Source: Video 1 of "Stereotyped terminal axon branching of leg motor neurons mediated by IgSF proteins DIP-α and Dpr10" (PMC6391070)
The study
The authors follow how motor neuron axons that supply the adult fly leg develop their connections with leg muscles during the pupal stage, and test the part played by certain cell-surface proteins in this.

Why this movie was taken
It is part of the basic description of normal development. A wild-type pupa was filmed alive through a small window cut in the pupal case over a foreleg (T1). Motor neurons of one lineage, LinA/15 (29 leg motor neurons), express membrane-bound myr::GFP, shown in false colour from dark purple (low) to yellow (bright). Muscles are not labelled. In the first frame a dotted box marks the tibia (Ti), with its proximal and distal ends written in, and "Ti-ltm" marks the axon bundle going to the tibia long tendon muscle. Confocal z-stacks were taken every 10 min, from about 25 to 37 h after puparium formation. The printed clock (h:min) runs from 00:00 to 12:20. Single panel; scale bar 50 µm.

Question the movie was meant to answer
What happens to the shape and arrangement of these axons, their bundles and their fine branches over this period?

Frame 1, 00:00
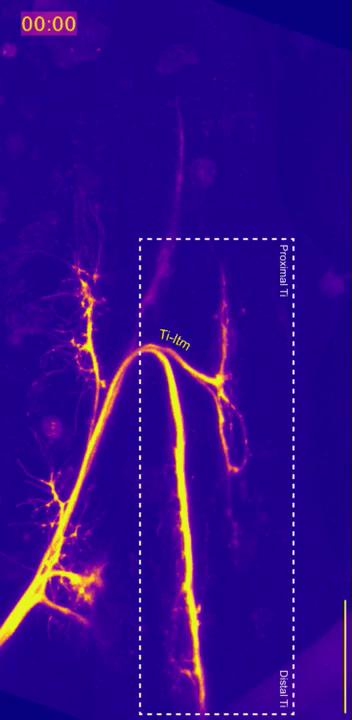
Each motor neuron of the LinA/15 lineage keeps its cell body in the ventral nerve cord and sends one axon into the foreleg, where it must find its own muscle, branch over it and later form synapses. The axons travel together, leave the shared nerve in small groups at set positions, and then divide into finer branches. Growing tips probe with filopodia, and contacts recognised through cell-surface proteins are probably stabilised while others retract. Muscle fibres develop in the same period but are unlabelled, so nerve–muscle contact can only be inferred here. The movie asks how these bundles become mature arbors in an undisturbed leg.

At about 25 h after puparium formation, the main routes are already laid. Membrane-bound GFP fills a thick shared trunk that runs through what is probably the femur, bends back near the knee, about 50 µm short of the marked proximal end of the tibia, and continues down the tibia. The Ti-ltm axons have left it at the bend and already split into a proximal and a distal arm, the distal one including a thin loop. Terminal growth is less advanced: femoral branches carry many fine, filopodia-like processes and one ends in a broad, ragged tip, whereas the tibial trunk has only short side sprouts, mostly toward its distal end.

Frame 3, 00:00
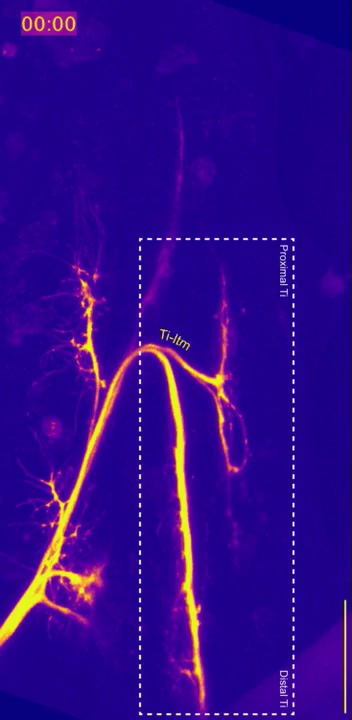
The motor axons have not had time to do anything: the printed clock still reads 00:00, and even the finest femoral filopodia and the thin loop on the distal Ti-ltm arm are identical, so this is the same time point held on screen. The stillness therefore says nothing about how stable these processes are. In other growing axons filopodia extend and retract within minutes, so at one stack every 10 min some of them should differ once the recording advances.

The state at about 25 h remains the baseline: Ti-ltm axons already separated from the main tibial bundle and split into two arms, with few fine branches along the tibia. The open question is whether later branches come from growth at the existing tips, from new sprouts along the bundles, or from axons peeling away from one another.

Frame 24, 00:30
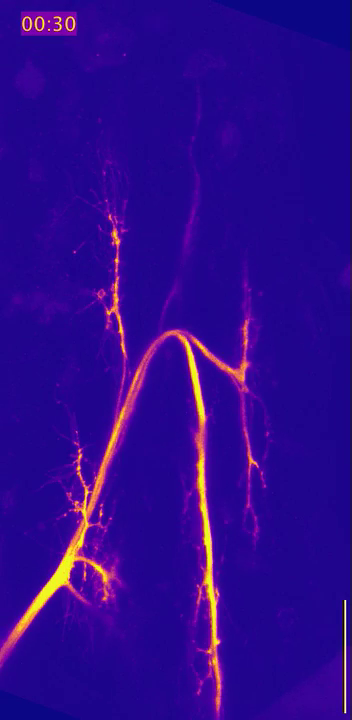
The motor neurons are now extending their terminal branches while the main axon routes hold. In the femur, the branch nearest the knee has become longer and slimmer, by roughly 15 µm in 30 min, with filopodia now concentrated ahead of its tip. The more proximal femoral branch has changed from a sideways fan into a shaft along the trunk. This suggests tips choosing a direction, probably as actin-rich filopodia explore and microtubules consolidate the favoured path, perhaps along growing muscle. A small tilt of the shifting leg could add to the apparent lengthening.

The distal Ti-ltm arm now forks near its former bright end, and its fine processes continue farther down the tibia. Faint strands already lay there, so some were probably thickened rather than newly grown. The proximal arm shows no clear advance. The tibial bundle carries more fine side processes distally, so tip growth and side sprouting both contribute; axons peeling apart is not yet evident.

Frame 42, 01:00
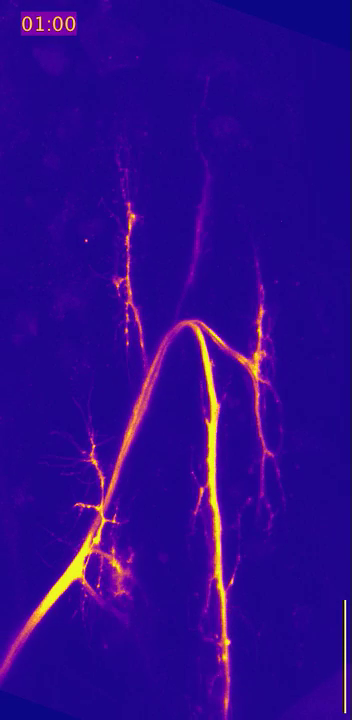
The motor neurons are now adding and sorting fine branches more than lengthening their main ones. Midway along the tibia, a faint sprout becomes a clear side branch with two opposite arms, bright only at 01:00, while another thin process rises from the opposite side of the bundle farther distally. Both support interstitial branching, in which local actin-rich protrusions are probably entered by microtubules and either consolidated or lost.

In the femur, the branch nearest the knee stops advancing. Its tuft of tip filopodia narrows, and a beaded side process lengthens back toward the branch's base, so exploration there has partly moved behind the tip. The more proximal branch instead spreads longer filopodia and strengthens side arms near its base.

The distal Ti-ltm arm keeps its fork without clear net extension, and its thin loop now meets the fork more visibly. The Ti-ltm stalk resolves into two strands near the knee, which could be axons loosening or merely the shifting leg changing the view.

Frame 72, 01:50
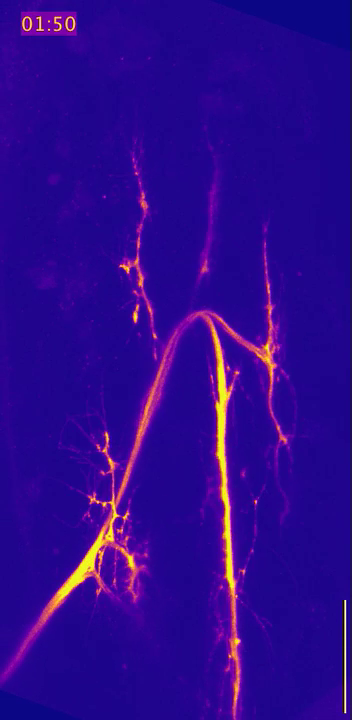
The motor neurons are now sorting their fine branches while the trunks stay put, though one apparent loss is mostly dimming. The mid-tibial side branch falls to about a third of its 01:00 brightness by 01:50, yet its stem and longer arm can be followed at the same site in every stack. The axons have therefore kept it, and movement behind the bundle or out of the imaged depth explains the dimming better than withdrawal. A new side branch meanwhile emerges from the tibial bundle just below the knee after about 01:20, and the thin distal process persists and extends farther back toward the knee.

In the femur, the proximal branch keeps its long filopodia while its basal arms subdivide, and the ragged ending opposite resolves into discrete twigs. The branch nearest the knee does not advance; the beads on its side process give way to one terminal swelling, perhaps a retracting tip.

The distal Ti-ltm arm's fork reduces to one main process, while the proximal arm becomes slimmer and slightly longer. The stalk's strands separate no further, so axons peeling apart remains unsupported.

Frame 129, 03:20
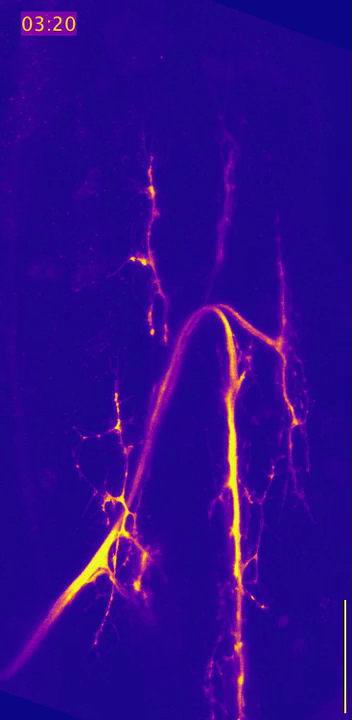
The motor neurons are now consolidating side branches along the tibia and beginning to link them. The mid-tibial side branch, faint but unbroken around 02:00, brightens again with a club-like end by 03:00 and dims by 03:20 without losing its position. A branch held at one site for over two hours is probably a maintained branch whose brightness varies with depth or membrane content, not a sprout that keeps regrowing. From about 03:10 a new beaded process leaves the opposite side of the bundle and reaches the thin distal process, which by now runs back to the fine processes of the distal Ti-ltm arm. Together they enclose a loop beside the bundle, although in projection true contact is only likely.

The sprout below the knee has now lasted about two hours and widens at its base. In the femur, the proximal branch extends by roughly 12–15 µm, replacing its fan of filopodia with fewer beaded arms, while another beaded process grows back along the proximal femur. The branch nearest the knee still does not advance; its swollen side process persists, so it was probably not retracting. The distal Ti-ltm arm gains fine side processes rather than length.

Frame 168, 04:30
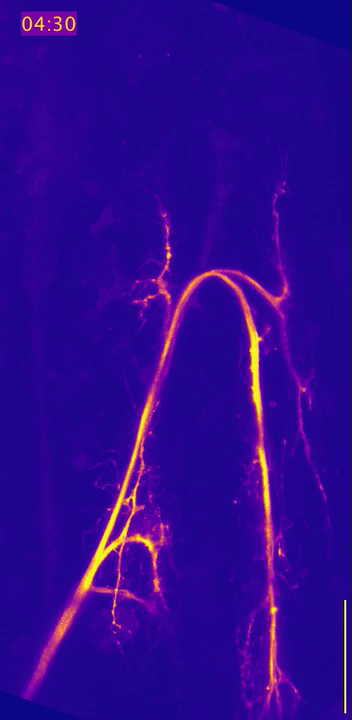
The leg turns and shifts during this interval, so most of the apparent remodelling is the same arbors seen from a new angle. Femoral branches swing together from the outer side of the trunk to the side facing the tibia between about 03:50 and 04:30. The broad, faint femoral trunk narrows and brightens, probably a flattened axon bundle now seen edge-on. The branch nearest the knee is probably foreshortened, not retracting, and my earlier estimates of its growth deserve equal caution.

Some growth probably continues underneath. The maintained mid-tibial branch reaches its brightest, with a club-like tip, at 04:00. On the other side of the bundle, cross-arms now join it to the parallel process at more than one level, so the tibial axons already form part of a ladder. By 04:30 branches on both sides of the mid-tibia are lost from clear view while a bright bead at the former tip holds its place, which suits rotation better than coordinated withdrawal. The distal Ti-ltm arm reaches farther as one slender main process, mostly by 04:00, perhaps tracking its muscle.

The broad femoral branch point now resolves into separate arms leaving at distinct positions, which shows hidden organisation, not new axon separation.

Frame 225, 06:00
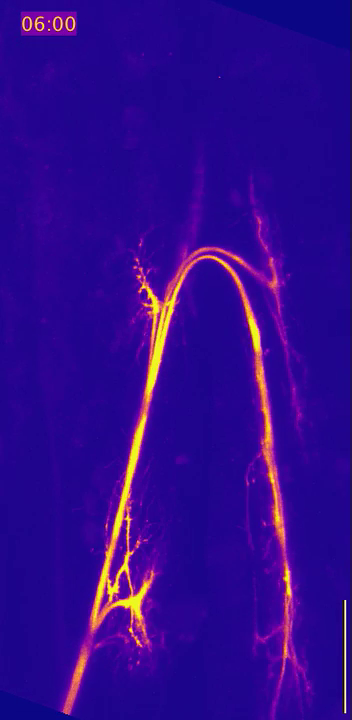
The motor axons are now being lengthened as the nerve's bend advances toward the joint. Between 05:00 and 06:00 the bend moves roughly 35 µm farther from the proximal femoral branches, which keep their arrangement, so axon is probably drawn out between anchored branches; the turning leg could add some of the change. In the femur, the arched proximal branch resolves into two opposed arms at a thickened node. Dense, short filopodia crowd this node from 05:10 to 05:40, fitting local exploration around a stable branch point. The neighbouring fine branch keeps its inverted-V fork, while the branch nearest the knee shortens and curls at 05:30, probably by tilt.

The Ti-ltm and main tibial bundles run as two parallel strands around the bend, increasingly distinct from about 05:10 and traceable into the distal femur by 06:00. From 05:50 a slender strand also leaves the Ti-ltm stalk just before its fork and runs beside the distal arm, the first sign that axons for the two arms are separating.

In the tibia, the mid-shaft side branch can be followed from 05:00 to 05:30 and again as a long, thin process at 06:00, so it has been maintained. Farther distally, a transverse arm joins a parallel process. The distal Ti-ltm arm dims without clear growth.

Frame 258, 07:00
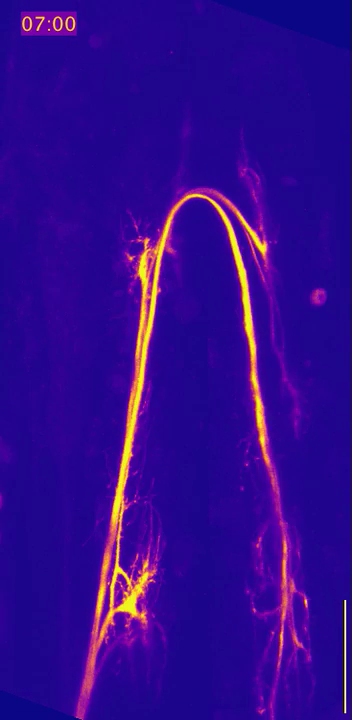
The motor axons keep lengthening, and the Ti-ltm axons keep peeling apart. The bend moves another 30 µm or so away from the proximal femoral branches within the hour, while those branches hold their layout, so most new axon length is being added between them and the bend. Pulling on axons that are already anchored could drive this, though a change of tilt may contribute.

The slender strand already present beside the distal Ti-ltm arm at 06:00 becomes clearer from 06:40 and by 07:00 leaves the stalk about 12 µm before the proximal arm turns back, compared with about 8 µm an hour earlier. Axons bound for the two arms are probably unzipping slowly toward the bend as adhesion between them weakens or each arm is pulled toward its own muscle region. The gap between the Ti-ltm and main bundles at the crest narrows again, which fits a changed view, not rejoining.

In the femur, the branch nearest the knee gathers from a long beaded process into a compact node with short radiating filopodia, by retraction or foreshortening. The proximal node keeps its fork and bears long, fine processes. The distal tibia displays more side branches, but the shifting leg also brings more of it into view.

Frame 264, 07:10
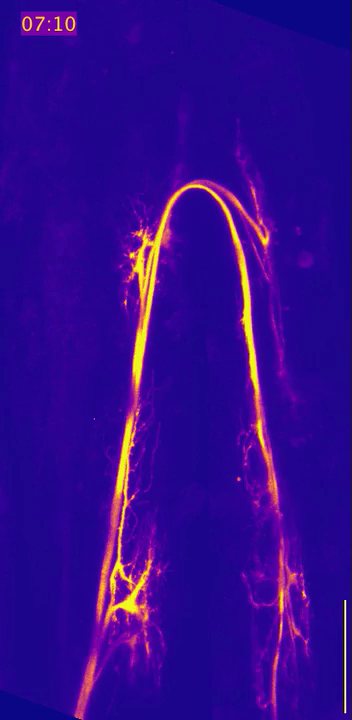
The motor neurons probably reveal existing branches more than they build new ones in this single 10-minute step. Fine twigs on the inner side of the mid-femoral axon bundle, already faintly present from 06:40, now stand out, a looped side branch becomes clear on the mid-tibia where thin processes lay before, and the branch nearest the knee opens from a compact node into several arms. Independent outgrowth at so many distant sites is a less likely explanation than a small turn or depth shift. The knee branch's earlier gathering was therefore probably foreshortening more than retraction.

The proximal femoral node keeps its forked core while its long, fine processes look rearranged, which again suggests a stable branch point with labile tips. A small bud on the upper tibial bundle could be a new interstitial sprout, but needs to persist.

The slender strand into the distal Ti-ltm arm stays separate from the stalk, as it has since 05:50. This favours a real split between the axons bound for the two arms.

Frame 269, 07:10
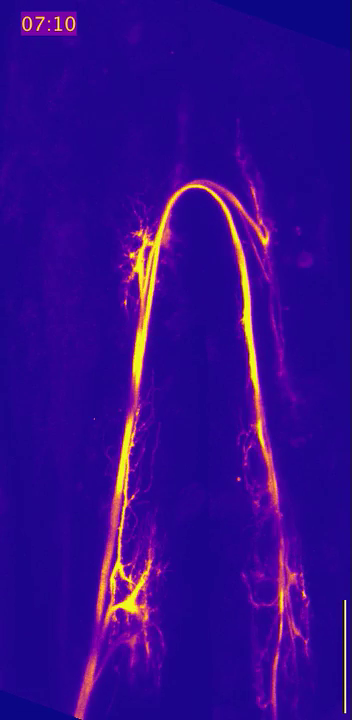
The motor neurons have had no time to change: the clock still reads 07:10 and even the finest twigs of the femoral branches are identical, so this is one time point held on screen. The stillness is not evidence that the arbors have stabilised, and the bud on the upper tibial bundle has not yet passed a test of persistence. The slender Ti-ltm strand has, since it can be followed in stacks from 05:50 onward.

The held view does make the Ti-ltm layout clear. Axons of the proximal arm run down the stalk and then double back sharply, while the slender strand heads straight into the distal arm without reaching that turn. Axons bound for opposite ends of the muscle are therefore probably already sorted within the stalk, and tension from their diverging courses could help pull them apart. If so, the split should move closer to the knee in later time points, whichever way the leg turns.

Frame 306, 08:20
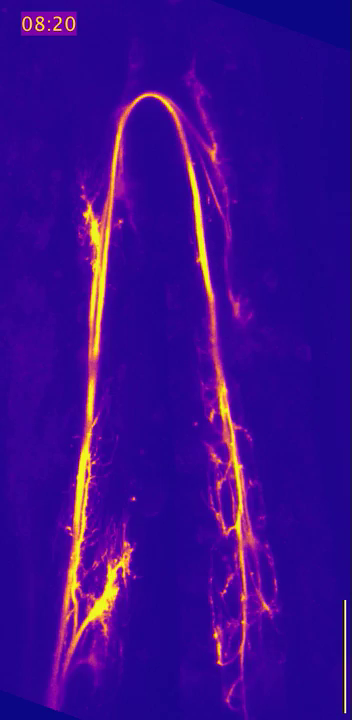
The Ti-ltm axons keep their split at the tibia, and the earlier prediction is partly met. The slender strand stays separate through the turn and leaves the stalk slightly nearer the knee, but most of the opening is at its other end: it now joins the distal arm roughly 30 µm beyond the fork, about twice as far as before. Axons within the distal arm may be unzipping too, though tilt could widen the gap. The arm ends in a compact tuft without clear lengthening.

In the femur, the proximal fork gathers gradually into one thick, oblique branch with short filopodia, and the branch nearest the knee narrows along the trunk. Arms may be aligning with muscle, or rotating into line. The bend has moved about 35 µm farther from the proximal femoral branches by 08:10 and nearly as far from its nearest branch. Femoral axons have been lengthening at this pace since about 05:00, so steady drawing-out by the developing leg is more likely than a passing change of tilt.

The upper tibial bud persists without growing. Distally, linked side branches and processes parallel to the bundle remain in view, as they have on and off since 05:10, favouring maintained arbors.

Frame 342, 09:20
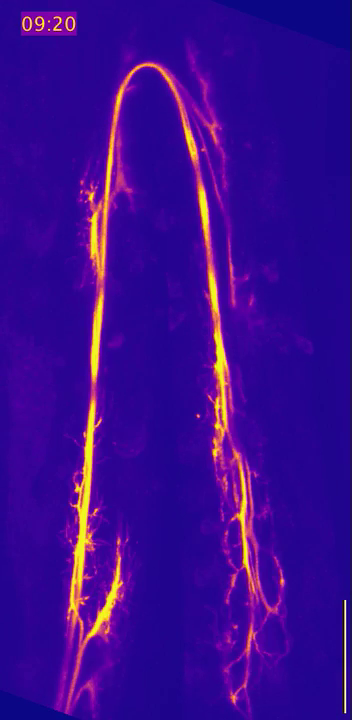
The Ti-ltm axons continue to unzip toward the knee, as predicted if the two arms' axons are pulling apart. At 08:20 the slender strand to the distal arm became distinct close to the fork. By 09:10 it can be followed roughly 10 µm nearer the knee, between the stalk and the main tibial bundle, and it remains separate at 09:20. Rotation still affects how wide the gap looks. The distal arm's tip tuft thins without clear advance.

Farther down the tibia, the main bundle, already splayed at its distal end, resolves into parallel strands nearer the knee from about 08:30, most widely at 09:20. Defasciculation or a better view could each explain this.

Mid-femoral twigs shift from the inner to the outer side of the trunk, which is mainly the leg turning. Tip filopodia on the branch nearest the knee rearrange every 10 min while its shaft holds. The knee bend advances another 13 µm or so, less than half its pace of the previous hours, so axon lengthening is slowing. The upper tibial bud is clearest at 09:00 to 09:10 and faint at 09:20.

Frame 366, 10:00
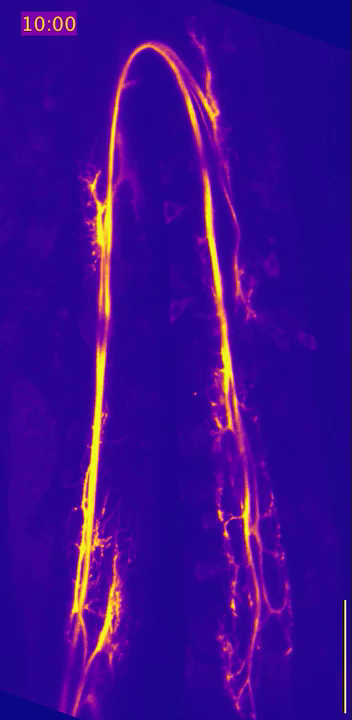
The Ti-ltm axons are now exploring at the end of the distal arm while keeping their split. The slender strand stays separate from the stalk. The arm's blunt tip sprouts a pair of curved prongs by 09:40 and ends in a small splayed fork by 10:00. It now lies roughly 10 µm farther from the knee, although the knee has shifted away by almost as much, so axon stretch or tilt may outweigh tip growth.

In the distal tibia, short transverse arms now link the bundle to thin, beaded processes running parallel on both sides. This ladder-like layout recurs from earlier views, so axons are probably spreading along neighbouring muscle territories. The mid-tibial twigs open into a looped meshwork at 09:40 and look sparse by 10:00, as likely turning as pruning.

In the femur, the branch nearest the knee opens into a clear fork, and the trunk below it resolves into parallel strands, probably that branch's axons running alongside the others.

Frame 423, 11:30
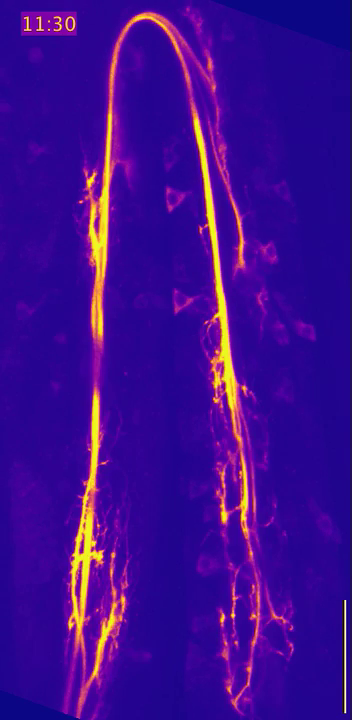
The motor neurons are now elaborating terminals within a settled layout. In the femur, the thick oblique proximal branch opens into several slender arms with long, fine processes, beginning by 10:30. Growth or a turned view could each explain this, although its base holds.

Mid-tibial twigs form curved loops beside the bundle that recur from 10:30 and are clearest at 11:30, so they are probably maintained arbors and the sparse look at 10:00 was not pruning. The upper tibial bud is present throughout and at 10:30 sends a fine process along the bundle, but stays short: a stable site that has not become a long branch.

The slender Ti-ltm strand stays separate. The distal arm carries a broad fan of twigs from 10:30 to 11:10, then ends bluntly at 11:30 with a faint process beyond, suggesting labile filopodia or a dim connection rather than withdrawal of the arm.

The knee moves about 13 µm farther from its nearest femoral branch and 7–10 µm from weakly labelled cells along the tibia, fitting passive axon stretch in both segments, or tilt.

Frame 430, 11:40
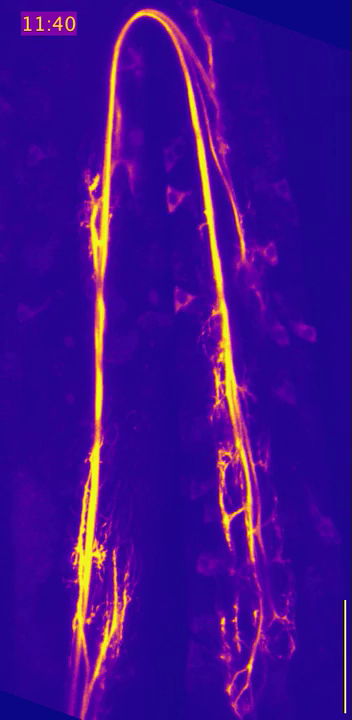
The leg turns or shifts in depth during this single 10-minute step, so the motor neurons probably reveal existing structure more than they build new branches. The mid-femoral trunk, dim at 11:30, is continuous again, while the tibial bundle dims below its mid-distal side arm. Axon trunks do not fade and recover this fast, so labelled axons are probably moving through the imaged depth. The break in the thin process beside that dim stretch, leaving isolated beaded pieces, is therefore better explained by lost view than by pruning.

Just proximal to that break, a transverse arm now clearly joins the bundle to a process running both toward the knee and distally, supporting the ladder-like layout. Its distal end tapers, perhaps a growing tip or simply where it leaves view. In the femur, the proximal branch's slender arms draw into straighter, parallel lines, probably rotation. The slender Ti-ltm strand stays separate and the distal arm does not lengthen, so that split survives another change of angle.

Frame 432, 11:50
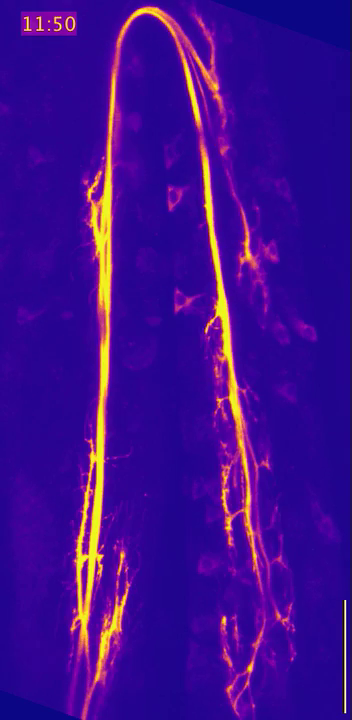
The Ti-ltm axons now display a branched ending on the distal arm rather than the blunt tip of 11:40. Two short arms diverge from the same position, and a beaded process runs on down the tibia along the path of strands faintly present 10 min earlier. This favours a dim connection over fresh outgrowth for the process I questioned at 11:30. The arm's shaft and slender strand dim together, so the split is harder to follow without evidence of rejoining.

On the tibial bundle, faint twigs at mid-shaft give way to a bright, hooked branch from the same node, while the dense mesh just beyond resolves into separate short arms. Actin-driven remodelling at a stable site is possible, but the femoral trunk shifts and shows its parallel strands farther from the knee in the same step, so rotation or depth probably explains much of this. The transverse arm and its parallel process hold, supporting a maintained layout.

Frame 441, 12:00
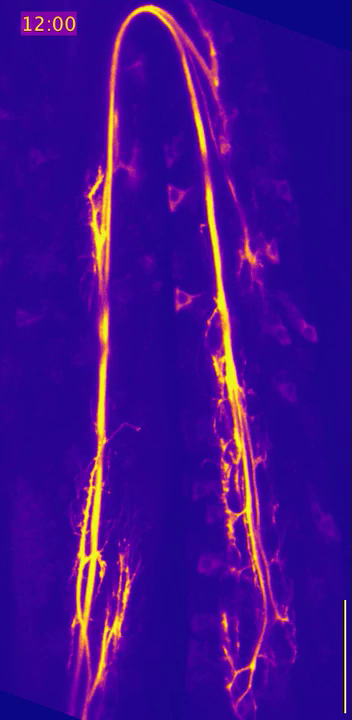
The motor axons probably hold their layout while the leg shifts in depth or angle again, because separate regions change together in this single 10-minute step. The distal Ti-ltm arm and its beaded process dim slightly as mid-tibial twigs brighten, while weakly labelled cells beside the tibia stay in place.

The hooked mid-tibial branch now runs on as a thin, curved process toward the next cluster of twigs, much as it did at 11:30, and a second loop reaches the side arms beyond. My 11:50 hook was therefore probably the near end of a maintained loop, not local remodelling. The main bundle resolves into parallel strands from this cluster onward, while the transverse arm keeps its place. Axons bound for successive muscle regions may already be sorted there, though no separation is caught happening.

In the femur, a fine process leaving the trunk beyond the proximal branch grows from roughly 12 to 17 µm and becomes kinked, perhaps filopodial extension but within what tilt could produce.

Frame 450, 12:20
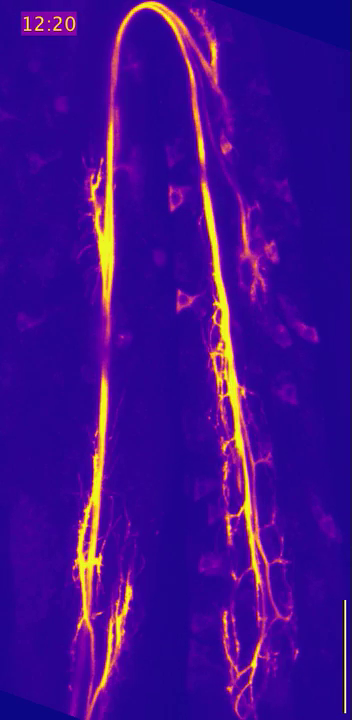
The motor neurons end the recording, about 37 h after puparium formation, still remodelling fine tips on a settled framework. The distal Ti-ltm arm's blunt hub gives rise to two slender, beaded branches, reaching about 5 µm farther down the tibia while neighbouring weakly labelled cells stay put. This suggests modest tip growth, although a faint process already lay there at 12:00. The slender strand feeding this arm remains separate.

The open mid-tibial hook closes by 12:10 into a loop, then a chain of loops, supporting a maintained arbor, with new contact or a changed view closing the gap. Farther distally, transverse arms join the outer strand to a parallel process, so the ladder-like layout serves both sides, perhaps matching muscle territories.

The proximal femoral process I thought might be extending at 12:00 is gone by 12:10, so it was labile or lost from view. The dim stretch of the femoral trunk moves farther from the knee, indicating a depth shift rather than axon loss.

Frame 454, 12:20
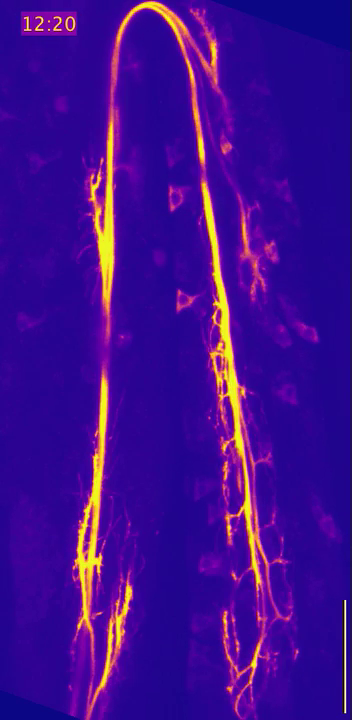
The motor neurons have had no time to change: the clock still reads 12:20 and even the two beaded tips of the distal Ti-ltm arm are identical, so this is the last time point held on screen. It cannot show whether those tips would have kept growing or whether the tibial loops are stable.

The held view does show a third, fainter process curving down from the same hub, so the arm ends in a small terminal arbor and not a simple fork. Over the whole recording, the sequence of routes and branch points holds while the bend travels far along the leg, so axons lengthen between their branches, mostly from 05:00 to about 09:00. Branching builds up along the tibial bundle and the Ti-ltm axons become visibly split. Maintained side branches, lengthening between branches and local separation of axons therefore probably shape the arbor more than long-distance tip growth, although leg rotation leaves their exact shares uncertain. Most motor sprouts touched muscle at about 38 h in another study (PMC8209334), but whether these branches match muscle territories remains a guess, because the muscles are unlabelled.

